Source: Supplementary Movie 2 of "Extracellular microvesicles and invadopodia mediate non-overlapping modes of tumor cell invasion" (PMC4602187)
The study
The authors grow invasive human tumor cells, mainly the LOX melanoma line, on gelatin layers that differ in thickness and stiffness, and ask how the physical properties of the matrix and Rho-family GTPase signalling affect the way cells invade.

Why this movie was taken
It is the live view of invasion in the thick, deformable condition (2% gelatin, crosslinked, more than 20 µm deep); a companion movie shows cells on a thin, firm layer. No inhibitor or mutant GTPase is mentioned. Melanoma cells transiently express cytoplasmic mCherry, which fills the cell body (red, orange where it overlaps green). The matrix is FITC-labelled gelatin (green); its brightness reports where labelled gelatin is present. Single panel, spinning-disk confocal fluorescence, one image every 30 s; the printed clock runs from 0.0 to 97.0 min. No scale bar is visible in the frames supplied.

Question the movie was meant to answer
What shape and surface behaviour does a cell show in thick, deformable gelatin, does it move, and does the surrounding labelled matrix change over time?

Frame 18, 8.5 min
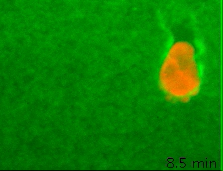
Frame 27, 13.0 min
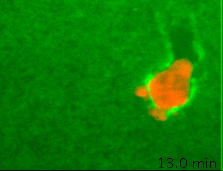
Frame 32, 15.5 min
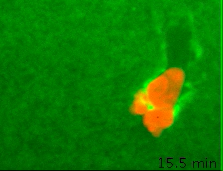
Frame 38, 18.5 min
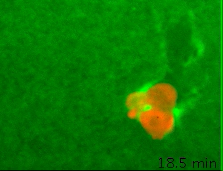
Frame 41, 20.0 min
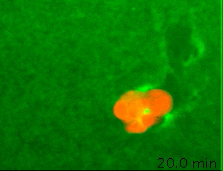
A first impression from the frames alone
The cell blebs into dense gelatin but not into the open space behind it. Seen: in the sampled frames, blebs form on faces touching gelatin or poke through the compacted rim. The rear stays smooth even when it borders a dim pocket (8.5–18.5, 44–50, 72.5–83 min). The flank abandoned from 51 min and the side facing the gap at 97 min are also smooth. The cell never re-enters its own channel. Established: pressure-driven blebs form where the cortex or its membrane attachment is weak. Inference: external resistance alone cannot choose the direction, because the least resisted side is the silent one. Either the rear cortex is stably reinforced, as in a uropod, or contact with gelatin locally promotes blebbing. This qualifies the 'path of least resistance' idea in the summary.

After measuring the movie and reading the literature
Melanoma cell blebs only at its front
One melanoma cell tunnelling through soft gelatin made 138 of its 149 counted bubble-like protrusions on its leading half and kept its back smooth whether that back faced the emptied tunnel or dense gelatin, which points to front-back polarity rather than gelatin contact, although fixed cells in the same paper show protrusions facing cavities.

A melanoma cell burrowing through soft gelatin puts out blebs at its front and draws a smooth, domed rear past the space it has emptied. The first reader saw this correctly. What needed testing was whether the emptied space, or the gelatin, has anything to do with it.

The limits come first. This is one cell in one optical section, with no cortical marker and no manipulation, and the companion movie, a flat cell, cannot test it. Travel direction is itself partly set by the blebs.

I counted 149 bleb events: 138 on the leading half and 7 beyond 110 degrees, at least two of which are clipped tails. All 35 artificial blebs pasted at the rear were detected and lower thresholds agree, so the rear silence is real.

The reader's contrast between gelatin and open space mostly dissolves at the rear. Rear faces on compacted gelatin bleb in 0.1-0.4% of sectors, front faces at the same density in 15%. Using where the cell had been rather than brightness, 140-160 degrees from the front there are no new bleb pixels in about 13,000 vacated or 10,000 fresh ones. Two results pull the other way: on the flanks fresh gelatin receives several-fold more blebs than vacated ground, so a modest contact effect survives; and in the front, blebs do enter ground the cell had just left.

At the turn around 50 minutes the west face stops blebbing while still against bright gelatin, and a dim gap is measured later. I tested whether this order is general. It is not: silence came before vacated ground in 6 of 15 sector spells, after it in 8. It stands as a single event.

The paper's own fixed cells add a caution. Control cells in Figures 1a and 3a carry small protrusions on sides facing cavities. Their direction of travel is unknown, so polarity is not refuted, but 'no blebs into open space' cannot be extended beyond this cell. The same figures, with the gelatin panels of Figure 2b, suggest that such pockets are true cavities, though in the movie FITC falls only to about 0.7-0.8 of the surroundings.

The reader is therefore right that low resistance alone does not choose the side, and of the two proposed causes a polarised rear is better supported than gelatin-triggered blebbing. The mechanism is untested here.

The source paper reports blebs at the 'invasive leading front' without discussing the quiet rear. The quiet rear of rounded blebbing cancer and melanoma cells, with an ezrin-rich uropod-like structure, is already described. Little is left as new.

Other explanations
1. Gelatin contact locally promotes blebbing: about 12% as the main cause, more as a small flank bias. For: the 60-140 deg excess toward fresh gelatin. Against: rear and rear-flank faces on dense gelatin bleb in only 0.1-0.4% of sectors; west flank quiet while in contact (one event); fixed control cells have protrusions facing cavities.

2. Rounded rear geometry suppresses blebs, as modelled in Dictyostelium (PMC5532237). Compatible with polarity. For: smooth dome. Against as sole cause: the cell is near-oval at 52-57 min yet blebs on one side. Not excluded as a contributor.

3. Least external resistance alone chooses the side: <5%. Against: the emptied side is the silent one. Within the front, blebs are rarer beside compacted rim (0.15 v 0.41-0.46), which would fit; but the correlation is -0.28 only at zero lag and +0.01 to +0.11 afterwards, so rim density does not predict later blebs.

4. Detection artefact: <3%. 35/35 synthetic rear blebs found; lower thresholds agree.

5. The pocket is not really open: not excluded here. In the movie FITC falls only to about 0.7-0.8 of surround. Fig. 2b gelatin panels show pockets as dark as the cell's own cavity, and Fig. 1a shows cavities beside a fixed cell nearly black, both favouring real cavities; stiffness was not measured.

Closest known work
Nearest: PMC5423224 (review; passages opened): rounded-amoeboid cancer cells in pliable matrix bleb over the surface 'except at the rear, due to ezrin-rich uropod-like structures' that dictate polarity, citing Lorentzen et al. 2011. Same: rounded cancer cell, pliable matrix, quiet rear. Differs: no comparison against a labelled vacated cavity. Lorentzen 2011 was not in the open search and not opened. What is left as new: only the per-angle comparison of vacated versus fresh ground, in one cell.

PMC5532237 (passages opened): round blebbing melanoma cells have an ezrin-rich uropod-like region with significantly reduced blebbing; rounded rear geometry disfavours blebs; front-back adhesion gradient. Differs: own data are Dictyostelium under agarose.

PMC9337749 (review; passages opened): intrinsic polarisation puts blebs at the front and ezrin at the back; confinement raises blebbing.

PMC7588466 (passages opened): E-cadherin focuses blebs at the front of zebrafish germ cells; differs: cell-cell contact, in vivo.

PMC3782453 (passages opened): Theileria-transformed macrophages make tunnel-like cavities in Matrigel and bleb at the leading edge, but shuttle both ways in the tunnel; this cell did not.

PMC4598863 (abstract only): a resilient rear cortex in Dictyostelium impedes unproductive blebbing.

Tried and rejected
- Silence precedes opening as a general rule: rejected, 6 of 15 sector spells yes, 8 no, 1 tie; kept only as one event.
- Dense rim suppresses later blebs and steers the turn: rejected; negative correlation only at zero lag.
- Bleb direction leads travel: no measurable lead.
- Direction-free axis from the vacated track: reproduces the bias but defines the rear by the pocket, so it cannot separate the two explanations.
- Fitted-plane FITC for pocket depth: unreliable, pockets read 1.0-1.3 low in the field, and fixed-box before/after ratios were 0.81-1.13; replaced by local raw comparison. The FITC sector values share this weakness, so the occupancy test, which uses no FITC, carries more weight.
- Cell-interior green as a zero reference: rejected, I assume the red display colour adds green to the cell.
- Rear protrusions in frames 34, 88-89 and 169 as blebs: clipped or blurred tails on viewing.

